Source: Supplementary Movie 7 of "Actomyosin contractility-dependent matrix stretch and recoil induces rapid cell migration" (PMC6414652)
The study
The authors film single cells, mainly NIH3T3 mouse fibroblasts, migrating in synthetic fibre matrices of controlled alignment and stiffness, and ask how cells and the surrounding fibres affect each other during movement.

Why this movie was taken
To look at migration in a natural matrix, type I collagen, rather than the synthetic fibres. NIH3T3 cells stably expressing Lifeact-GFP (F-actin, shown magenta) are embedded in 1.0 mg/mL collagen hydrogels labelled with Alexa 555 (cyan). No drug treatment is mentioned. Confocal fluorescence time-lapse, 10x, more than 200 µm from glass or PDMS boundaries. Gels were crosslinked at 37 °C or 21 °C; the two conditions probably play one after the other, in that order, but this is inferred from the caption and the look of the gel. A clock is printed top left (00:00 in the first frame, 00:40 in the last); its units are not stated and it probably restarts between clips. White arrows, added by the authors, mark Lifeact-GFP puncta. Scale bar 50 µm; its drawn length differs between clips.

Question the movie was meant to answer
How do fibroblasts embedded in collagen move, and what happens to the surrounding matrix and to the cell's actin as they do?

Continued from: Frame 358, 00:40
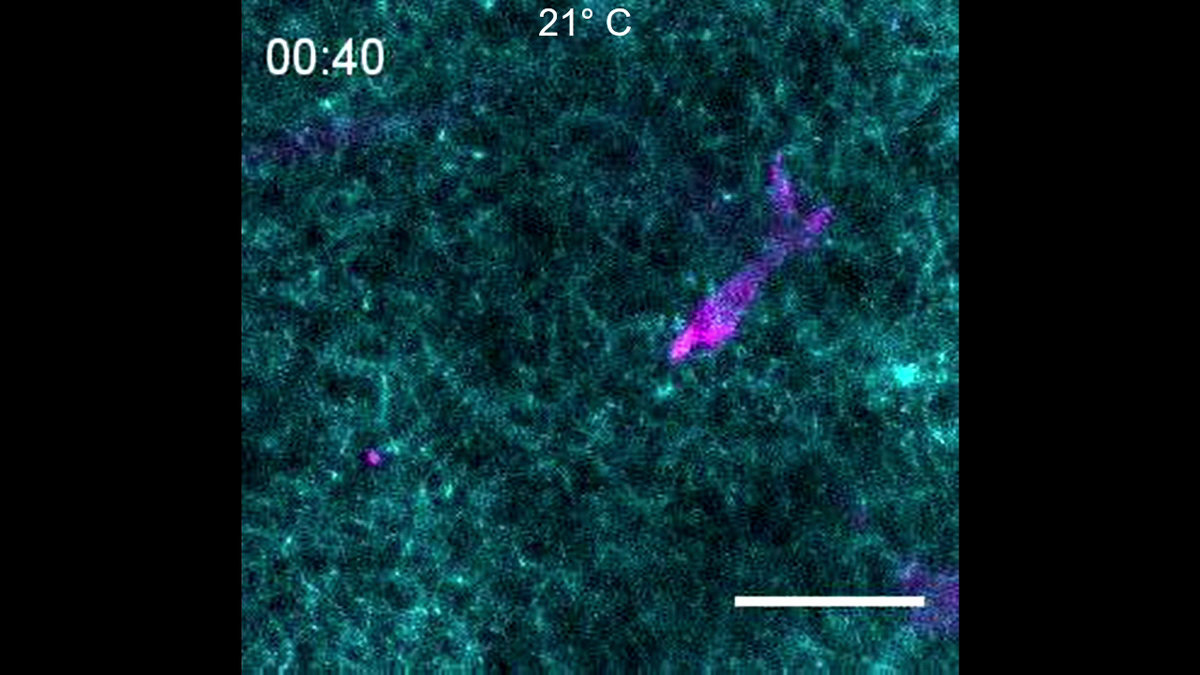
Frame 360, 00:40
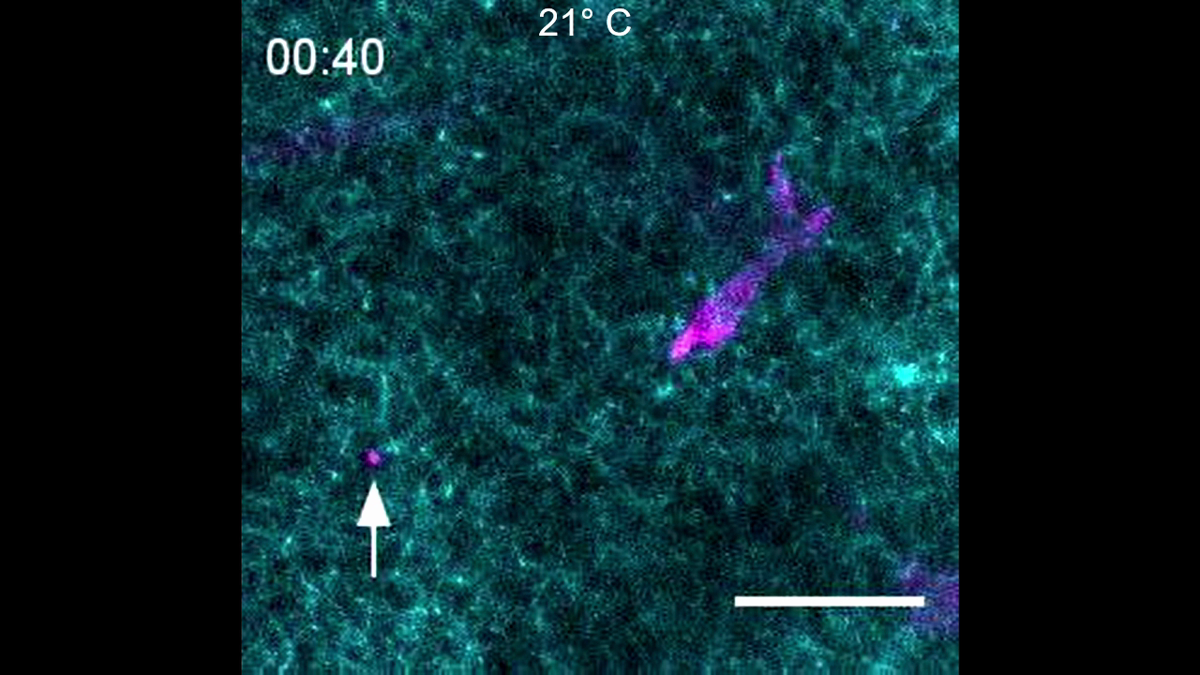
The fibroblast shows no new behaviour here: the same time point is held at 00:40, and only the authors' arrow is added, marking the Lifeact-GFP punctum left where the long process ended. The authors evidently see the same outcome in both gels, so leaving an actin spot behind is not confined to one collagen texture, though that rests on one cell from each.

The held view shows a compact punctum about 4 µm across, more than 80 µm from the cell's actin-rich rear. Collagen is not obviously gathered around it, apart from a small bright patch beside it and a short strand ending about 10 µm away. The gel on every side of the spot has shifted by several micrometres since the tail was attached, so a punctum gripping fibres should have ridden outward with it. It could have done so if it came from slightly behind the old tip. That origin cannot be read from two images, so a fragment merely trapped in the mesh, or one from the very tip, would look the same.

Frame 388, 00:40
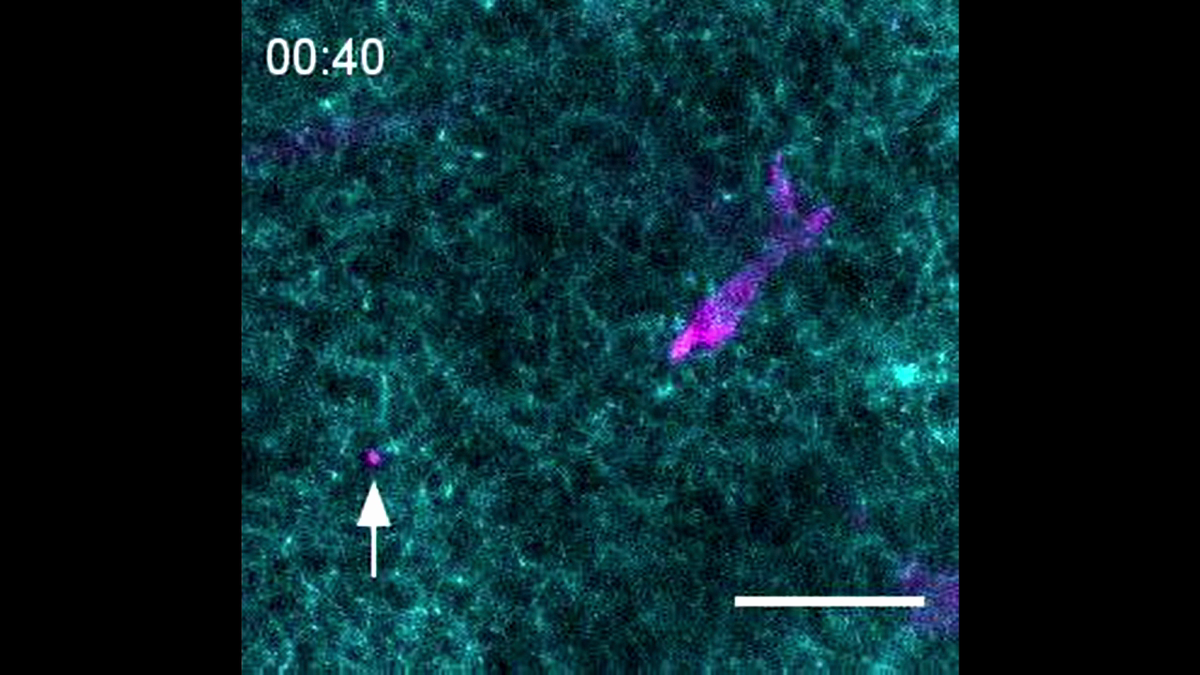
The fibroblast shows no new behaviour here: the final time point is still held at 00:40, with the cell, punctum and collagen unchanged, so this cannot show whether the cell rests, re-extends a rear process or keeps advancing after release.

The held view shows that the shortened cell's long axis is turned roughly 25–30° from the line back to the punctum. It lies along the course of the former front arm, as expected if the rear was drawn up behind existing front attachments rather than the whole cell being flung straight. No distinct collagen tract or empty channel marks the vacated path, although narrow ones would be hard to resolve at 10x.

Across both gels, the movie shows the same cycle: the cell stretches at opposite ends while the collagen beyond them is drawn in, then one long end is lost, the collagen moves back out, the body makes a net advance and an actin spot is left behind. The reversed matrix motion makes elastic strain stored in the collagen, as well as tension in the cell, much the likeliest explanation. Force was not measured, and neither the moment of release nor a break in the tail was recorded.

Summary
A fibroblast in collagen moves by extending actin-driven protrusions, gripping fibrils and pulling them in. In both gels the cell stretched while the matrix was drawn toward it, then shortened abruptly at one end as the matrix recoiled.

In the 37 °C gel, the poles alternately probed and withdrew (00:00–00:20), then both lengthened (00:20–00:40) while the body barely moved and the collagen beyond the two ends came about 5 µm closer together. By 00:50 the long end was gone, its trailing edge lay about 75 µm ahead of the old tip, the body had advanced about 26 µm, and the collagen had moved back apart by 5–6 µm.

In the coarser 21 °C gel, another cell stretched from about 100 to 124 µm by 00:20. At 00:30 its long process drew in and a flank branch grew. Collagen was drawn in by about 5 µm in total before release. By 00:40 the cell had shortened to about 60 µm, its body had advanced 10–15 µm, and about 4 µm of the matrix displacement was recovered.

Each cell left a small Lifeact-GFP spot near its old tip. Probably adhesions held that end until the tail tore or slipped, but the release itself fell between time points.

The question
The movie answers it well for movement and matrix, less well for the mechanism of release. Both fibroblasts moved by stretching and then rapidly retracting a long rear, rather than by steady gliding: compare 00:40 with 00:50 at 37 °C, and 00:30 with 00:40 at 21 °C. F-actin concentrated at protrusion tips before release. Afterwards the shortened cells were brighter, at least in part, and a punctum remained behind (arrowed at 00:50 and 00:40).

The surrounding matrix was pulled inward along the cell's axis before release and sprang outward at both ends after it, in both gels. The motion shortens or stretches the gel mainly along the cell, so uniform drift does not explain it. Collagen signal in the first cell's fork also rose and then faded. The matrix therefore stores and returns much of the deformation. The force itself, tearing of the tail, and how far the recoil propels the cell remain inferences, with one followed cell per gel and coarse timing.

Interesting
1. The end that later became the rear was still growing, with an actin-rich tip, shortly before release (00:20–00:40 at 37 °C; 00:00–00:20 at 21 °C), and collagen was being drawn in at both ends. Rear identity may therefore be decided by which grip fails. I am fairly sure of the growth and the pulling, less so of the meaning. Faster imaging with an adhesion marker, plus laser cutting of either end, would test it.

2. In the 21 °C gel the matrix recovered most, but perhaps not all, of the inward shift, whereas at 37 °C the recoil slightly exceeded the shift recorded at 00:20–00:40. The coarser gel might keep some permanent deformation, or its cell might still have been pulling. I am unsure, because there is one cell per gel and the differences are about 1 µm. Embedded beads, followed by killing the cell or blocking its actin, would separate lasting deformation from remaining tension.

3. The first cell's punctum was much dimmer than its earlier tip, so most F-actin probably retracted or disassembled. I am moderately sure, because focus could dim it. Z-stacks with membrane and integrin markers would show whether the punctum is a sealed fragment and whether it rides outward on the recoiling collagen.

